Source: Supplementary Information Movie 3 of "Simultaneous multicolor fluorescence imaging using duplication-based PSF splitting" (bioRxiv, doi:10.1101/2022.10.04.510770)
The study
The authors built the "Circulator", an optical add-on that splits the light of each emitter into copies of its original spot. Each single-colour emitter should appear as two spots, and the relative position of the two encodes its emission colour (green, orange or red), so all colours share one camera image.

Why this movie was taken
It is a cell-free test of single-particle tracking. DNA origami platforms (100 × 70 nm) are held by cholesterol anchors on a supported lipid bilayer (POPC) on glass. Each platform carries dyes of one colour only: AF488, Cy3 or AF647. The movie is a single greyscale panel, with no printed clock, labels or scale bar. Grey level is fluorescence intensity, not colour. The frame interval is not stated. Camera pixels are 108.3 nm; if the file is not rescaled, the field is about 43 µm wide.

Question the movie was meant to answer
Can differently labelled particles be told apart by their spot patterns in one recording, and how do they behave over time?

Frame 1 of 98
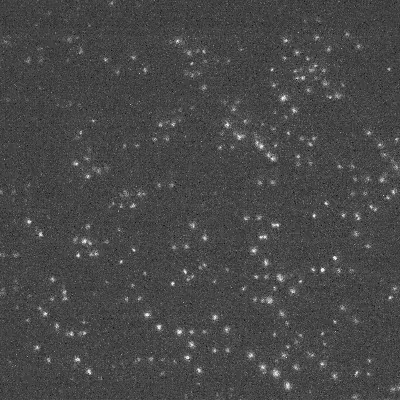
The system is a cell-free mimic of proteins moving in a membrane. A POPC bilayer on glass acts as a two-dimensional fluid, and DNA origami platforms float on it, held by cholesterol anchors that insert into the lipid. POPC is fluid at room temperature, so thermal motion should carry each platform sideways in a random walk, slowed by drag on its anchors and by friction with the glass. The movie will test whether three populations, carrying AF488, Cy3 or AF647, can be followed together and told apart as they move.

At this moment the platforms are scattered over the bilayer as mostly separate particles, with some crowded patches but no large aggregates. Many resolve into two copies in three recurring arrangements: side by side, about 1.4 µm apart, or along either of two opposite diagonals, about 1.85 µm apart. This fits three dye populations, though the frame does not show which arrangement belongs to which dye. In one place two platforms of the same type lie roughly half a micrometre apart, so a close doublet appears twice. Brightness varies, probably through dye type and number per platform; platforms along the diagonal with the upper copy on the left are on average the brightest. At 100 × 70 nm the platforms are below the diffraction limit, so spot size does not report their shape. One frame cannot yet separate mobile from stuck platforms.

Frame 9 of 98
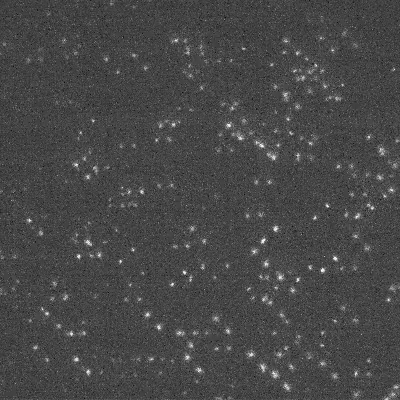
The platforms are now visibly diffusing in the bilayer, but unequally. Several shift by about 0.3-0.5 µm over these eight frame steps, in different directions, while others stay within roughly 0.1 µm. Stage drift or lipid flow would carry all of them together, so thermal motion fits better. The near-stationary platforms are probably held by glass contact or bilayer defects, or have more anchors and thus more drag; so short a stretch cannot show they are truly stuck.

The two copies of each moving platform step together and keep their spacing and orientation, so colour identity survives movement.

The close doublet of same-type platforms tumbles slightly, then closes from about half a micrometre to one unresolved, brighter spot. Both copies show this identically, so two platforms really approached each other. Their centres now lie within the diffraction limit; whether they bound or are merely passing depends on whether they separate again.

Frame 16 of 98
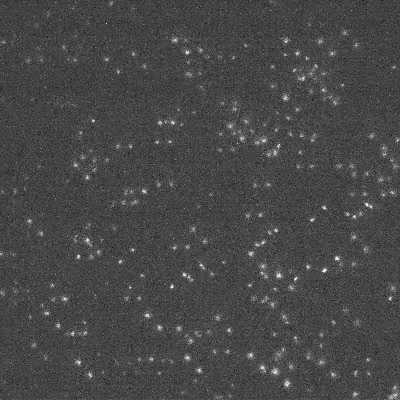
A very close approach now proves reversible: the bright same-type pair, most likely the one that merged earlier, stays unresolved through frame 11, shows as two by frame 13 and reaches about 0.7 µm apart by frame 15. Both copies split identically, so two platforms really separated. Thermal motion readily explains a passing encounter; brief weak contact is possible, but durable binding is now unlikely. The line joining the two platforms also swings as they part, arguing against a rigid dimer.

Mobility remains uneven. One side-by-side platform travels about 0.8 µm by frame 13 and then barely moves, as a random walk or transient trapping would allow, while several bright platforms hold position within about 0.1 µm. Persistence since frame 9 strengthens the case for pinning or high drag, probably at the glass or at bilayer defects.

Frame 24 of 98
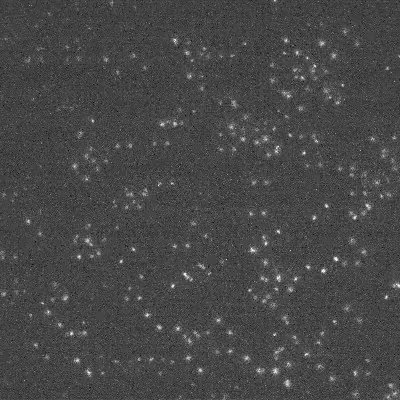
The platforms keep diffusing as independent particles, and a same-type pair, probably the one that closed and reopened earlier, now drifts well apart. Its members go from about 0.7 µm to 1.0 µm by frame 20 and 1.6 µm by frame 23, with a small step back on the way, as a random walk would give. Both copies show the same separation. One member does most of the moving (about 0.8 µm against 0.3 µm), so the two neighbours differ in mobility or in chance displacement. This further weakens the case for durable binding.

The wandering platform's lower copy now overlaps one copy of a platform of the other diagonal type, making a bright spot. Their remaining copies stay far apart, so this is an optical coincidence, not an encounter.

One population is losing fluorescence. Platforms with the upper copy on the left and the lower on the right are down by about a fifth since frame 1, stationary ones included, while the other two patterns have changed by 5% or less. Neither focus nor lamp drift would normally pick out one pattern, so photobleaching of one dye is the likeliest cause.

Elsewhere, one side-by-side platform probably moves about 1 µm with its copy spacing kept, while several bright diagonal platforms again stay within roughly 0.1 µm.

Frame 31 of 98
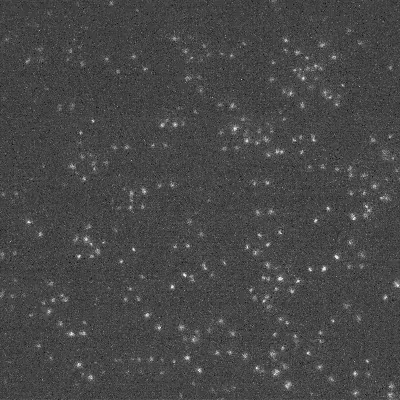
The same-type pair keeps drifting apart, from about 1.6 to 2.2 µm, in both copies. The same member again makes most of the journey (about 0.6 µm against 0.2 µm), which favours a real mobility difference between them, though two intervals cannot exclude chance. The bright spot formed by this wanderer's lower copy and a copy of the opposite diagonal type elongates by frame 26, then resolves into two, now about 1.1 µm apart. Each platform kept its own copy arrangement throughout, confirming the optical coincidence.

Two side-by-side platforms roughly 3 µm apart behave differently: one travels about 0.8 µm while the other stays within about 0.1 µm. This need not be a lasting difference between them, because the quiet one moved some 0.3 µm in each of the two stretches before frame 16; a chance lull or brief trapping would do as well. One bright diagonal platform moves about 0.6 µm with both copies in step, whereas others of both diagonal types hardly move, so brightness alone does not mark pinned particles.

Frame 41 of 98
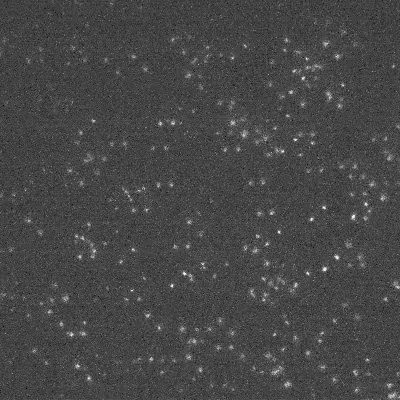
The mobile platforms keep wandering, and the same-type pair followed since frame 1 shows that its separation is not one-way. The gap shrinks from about 2.2 to 1.9 µm by frame 38, then reopens to about 2.4 µm, while the less mobile member stays within about 0.1 µm. A reversal like this fits diffusion better than repulsion or flow. A third interval with the same member moving more strengthens the case for a real mobility difference.

The contrast also appears within one diagonal type: a bright platform barely moves, while a neighbour about 3 µm away shifts about 0.5 µm, both copies in step. Their shared pattern, hence probably shared dye, again points to local glass contact or anchor engagement.

In a crowded patch, a bright spot spreads and dims for two reasons. It was the upper copy of a stationary diagonal platform overlaid by one copy of a side-by-side platform, which now slides out from under it. The stationary platform is also bleaching: its isolated lower copy weakens too. Across the bilayer, platforms with the upper copy on the left have by now lost about a third of their brightness, while the other two patterns have hardly changed.

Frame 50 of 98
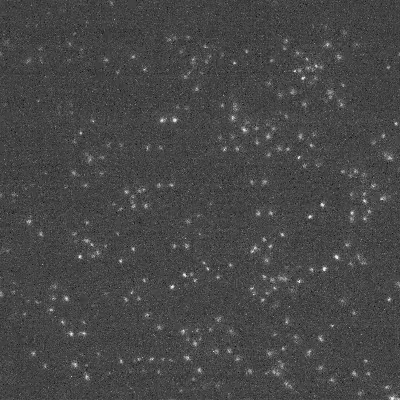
Overlapping copies can imitate a meeting between platforms. A bright side-by-side platform appears to have a dim side-by-side neighbour about 0.7 µm away, which merges into it by frame 47 as both bright copies gain light. The dim spots are really the lower copies of two different diagonal platforms, about 1.5 µm apart at frame 41 and about 1.1 µm apart near frame 49; their upper copies remain separate and visible. So two wandering platforms slid their lower copies across the bright platform's copies, and nothing met.

A genuine parting also occurs: a close pair sharing one diagonal pattern has elongated copies that each open into two spots about 0.7 µm apart, as expected if two separately moving platforms part. A different bright spot also splits, but its two halves have different partners, one diagonal and one side by side. It was an optical overlap, ended mainly by the diagonal platform shifting about 0.3 µm.

Mobility stays uneven: one side-by-side platform moves about 0.6 µm while another hardly moves, and a bright diagonal platform stays fixed as a same-pattern neighbour shifts about 0.5 µm. The longer this platform holds position, the better pinning or strong drag explains it.

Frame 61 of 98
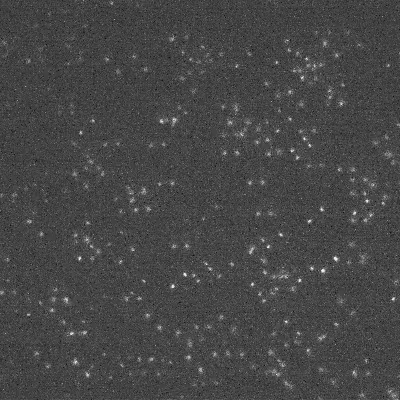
Same-pattern platforms continue to meet by chance. Two platforms sharing one diagonal pattern approach from about 1.5 µm to 1.2-1.3 µm by frame 54, then to just under 1 µm. Both copies show the same closing gap, so the platforms truly neared each other. One did most of the travelling (about 0.5 µm against 0.2 µm), as unequal random walks would give, and at this distance they are not touching.

Another change is optical. One copy of a bright side-by-side platform grows a tail, probably because the lower copy of a dim diagonal platform is sliding out from beneath it. The dim platform's upper copy shifts likewise.

Uneven mobility persists within patterns. One bright diagonal platform hardly moves until frame 55, then shifts about 0.4 µm with both copies in step, while a brighter one with the same pattern stays within about 0.2 µm. The late shift fits either transient trapping or ordinary diffusion, so a quiet stretch alone does not prove permanent pinning.

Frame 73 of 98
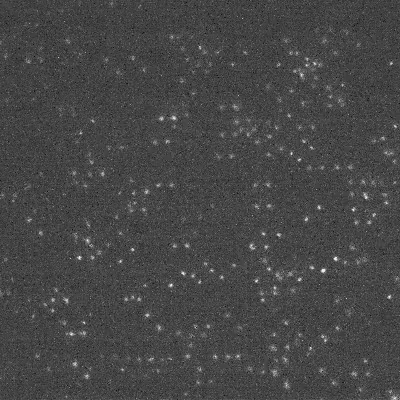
Thermal motion brings neighbours together without holding them. The same-pattern diagonal pair that was approaching narrows to about 0.6 µm near frame 67, then reopens to roughly 1.0 µm. Both copies show the same reversal, so the platforms really neared and parted. At 0.6 µm they were still several platform widths apart, so no contact or binding is implied.

Two side-by-side platforms close from about 3.5 to 2.3 µm, each moving some 0.7 µm. This steady approach resembles attraction, but they are too far apart for direct contact, so chance diffusion is likelier. One bright diagonal platform still stays within about 0.1 µm, strengthening the case for pinning or strong drag.

The tail noted earlier now resolves into a separate spot, its dim partner copy still in step, confirming overlap. Elsewhere, an elongated spot becomes compact as a diagonal platform shifts about 0.7 µm; its other copy stays single, so this is probably optical overlap with an opposite-diagonal platform.

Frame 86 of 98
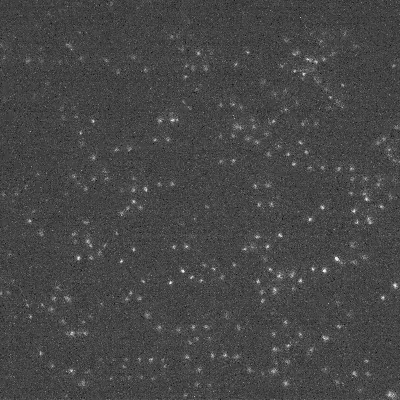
Thermal wandering continues without turning into binding. The same-pattern diagonal pair stays about 1.1-1.4 µm apart, but the line joining its members swings by roughly 20°, identically in both copies, so the platforms still move independently rather than as a rigid dimer. The steady approach of the two side-by-side platforms also stalls: their gap narrows to about 1.9 µm by frame 77, then fluctuates between about 2.0 and 2.3 µm, which weakens attraction and favours chance diffusion.

A bright spot, probably the one that became compact earlier, loosens, closes again around frame 82, then splits. One diagonal platform shifts about 0.8 µm back and forth, while the opposite-diagonal platform beneath it moves little and their other copies stay apart, confirming optical overlap.

Mobility differs within the opposite-diagonal pattern too: one platform probably travels about 0.8 µm while another stays within 0.1 µm. That same pattern, with the upper copy on the left, is now at about half its starting brightness, while the others keep theirs. At the field edge, a bright platform drifts inward about 0.7 µm, bringing its second copy into view.

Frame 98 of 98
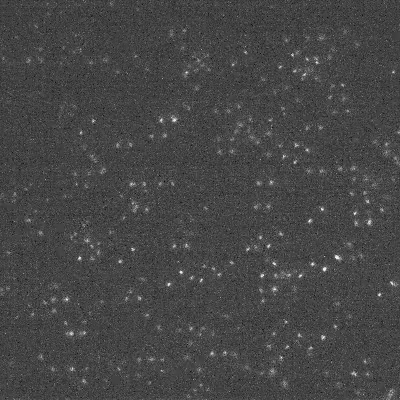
The supposed approach of the two side-by-side platforms now reverses: their gap reopens gradually from about 2.1 to 2.5 µm. That leaves chance diffusion as the best explanation, with no sign of attraction. The same-pattern diagonal pair stays about 1.0-1.3 µm apart, while the line joining its members turns a few degrees further by frame 89 and then swings back by about 40°, so they remain unlinked.

In a crowded patch, both bright spots of a side-by-side pattern spread and dim, perhaps because two platforms are parting, though the second one's partner copy is not clear and a fading copy of a stationary diagonal platform lies in the same place. A nearby diagonal platform travels some 0.7 µm with both copies in step.

One dye population ends much dimmer. Platforms with the upper copy on the left keep a little under half their starting brightness, stationary ones included, while the other two patterns keep more than nine tenths. Photobleaching of one dye is the best explanation.

Unequal mobility lasts to the end. One side-by-side platform probably moves 0.6 µm while a same-pattern neighbour stays within 0.1 µm, and bright diagonal platforms still hold within about 0.15 µm, consistent with pinning or strong drag.

Across the movie, copy patterns survive motion and overlap, and no followed encounter proved lasting. Crowding still leaves some assignments uncertain.

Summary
Cholesterol anchors hold DNA origami platforms in a fluid POPC bilayer, so thermal motion carries them sideways in two dimensions. From frame 1 the platforms are scattered unevenly, with sparse areas and crowded patches. By frame 9 some shift 0.3-0.5 µm in unrelated directions, as diffusion rather than flow would give, and over longer lags the typical mean squared displacement grows in proportion to elapsed frames, as for free diffusion. Roughly a quarter of the long-lived tracks hardly move, and several keep their places through frame 98, probably pinned at the glass or bilayer defects, or slowed by extra anchor drag. The frame interval is unknown, so these are not speeds.

Chance meetings form and end. One same-pattern pair merges by frame 9, reopens by frame 13, and is about 2.4 µm apart at frame 41; it remains apart at frames 73 and 98, one member being clearly more mobile than the other. Two side-by-side platforms near each other until about frame 77, then part, so attraction is unlikely. No followed encounter proved lasting. Meanwhile one of the three patterns steadily loses a little over half its brightness.

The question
Largely yes for isolated platforms. They fall into three copy arrangements, side by side (about 1.4 µm) or along either diagonal (about 1.85 µm), visible in frames 1, 24, 41, 73 and 98. Copies move in step, and their arrangement survives optical overlap (frames 24-31 and 61-73), so three classes can be told apart in one recording. The movie gives no key linking arrangement to dye, no single-dye control and no error rate, and crowding can mislead: around frames 33-49 the lower copies of two diagonal platforms look like a dim side-by-side platform merging with a bright one. Behaviour is clear qualitatively: unequal diffusion, nearly stationary platforms in all three classes, and brief encounters. Typical displacements are alike in the three classes, about 0.3 µm over eight frames. Diffusion coefficients in real time would need the frame interval.

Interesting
1. Platforms along one diagonal (upper copy left, lower copy right) end at about 44% of their starting brightness, and stationary ones fade as well, while the other two patterns keep over 90%. This dimming is measured; dye-specific photobleaching is the likeliest cause, since a change of focus or illumination common to all would not normally spare two patterns. Which dye it is remains unknown. AF488 bleaches fast in other single-molecule work (PMC2924373), but this pattern also has the broadest spots, which hints weakly at a longer wavelength. Test: intensity traces from single-dye samples at several laser powers, with and without oxygen scavenger.

2. Stationary and mobile platforms coexist within each pattern, so dye alone does not set mobility. Local glass contact or the number of engaged anchors may. For origami on supported bilayers, a broad spread of diffusion constants was attributed to varying anchor number (PMC8295357), and on cell membranes more anchor sites meant more immobilisation (PMC13329991). The contrast is clear; its cause here is a guess. Test: vary anchor number, use a polymer-cushioned bilayer, and check lipid fluidity by FRAP.

3. False meetings arise because one platform's copy can cross another's. In frames 41-50 the apparent merger resolves only when each dim spot is matched to its own upper copy. A true meeting must appear in both copies of both platforms, as the pair of frames 1-15 does. Test: simulate or image known densities of single-dye platforms and count wrong pairings.

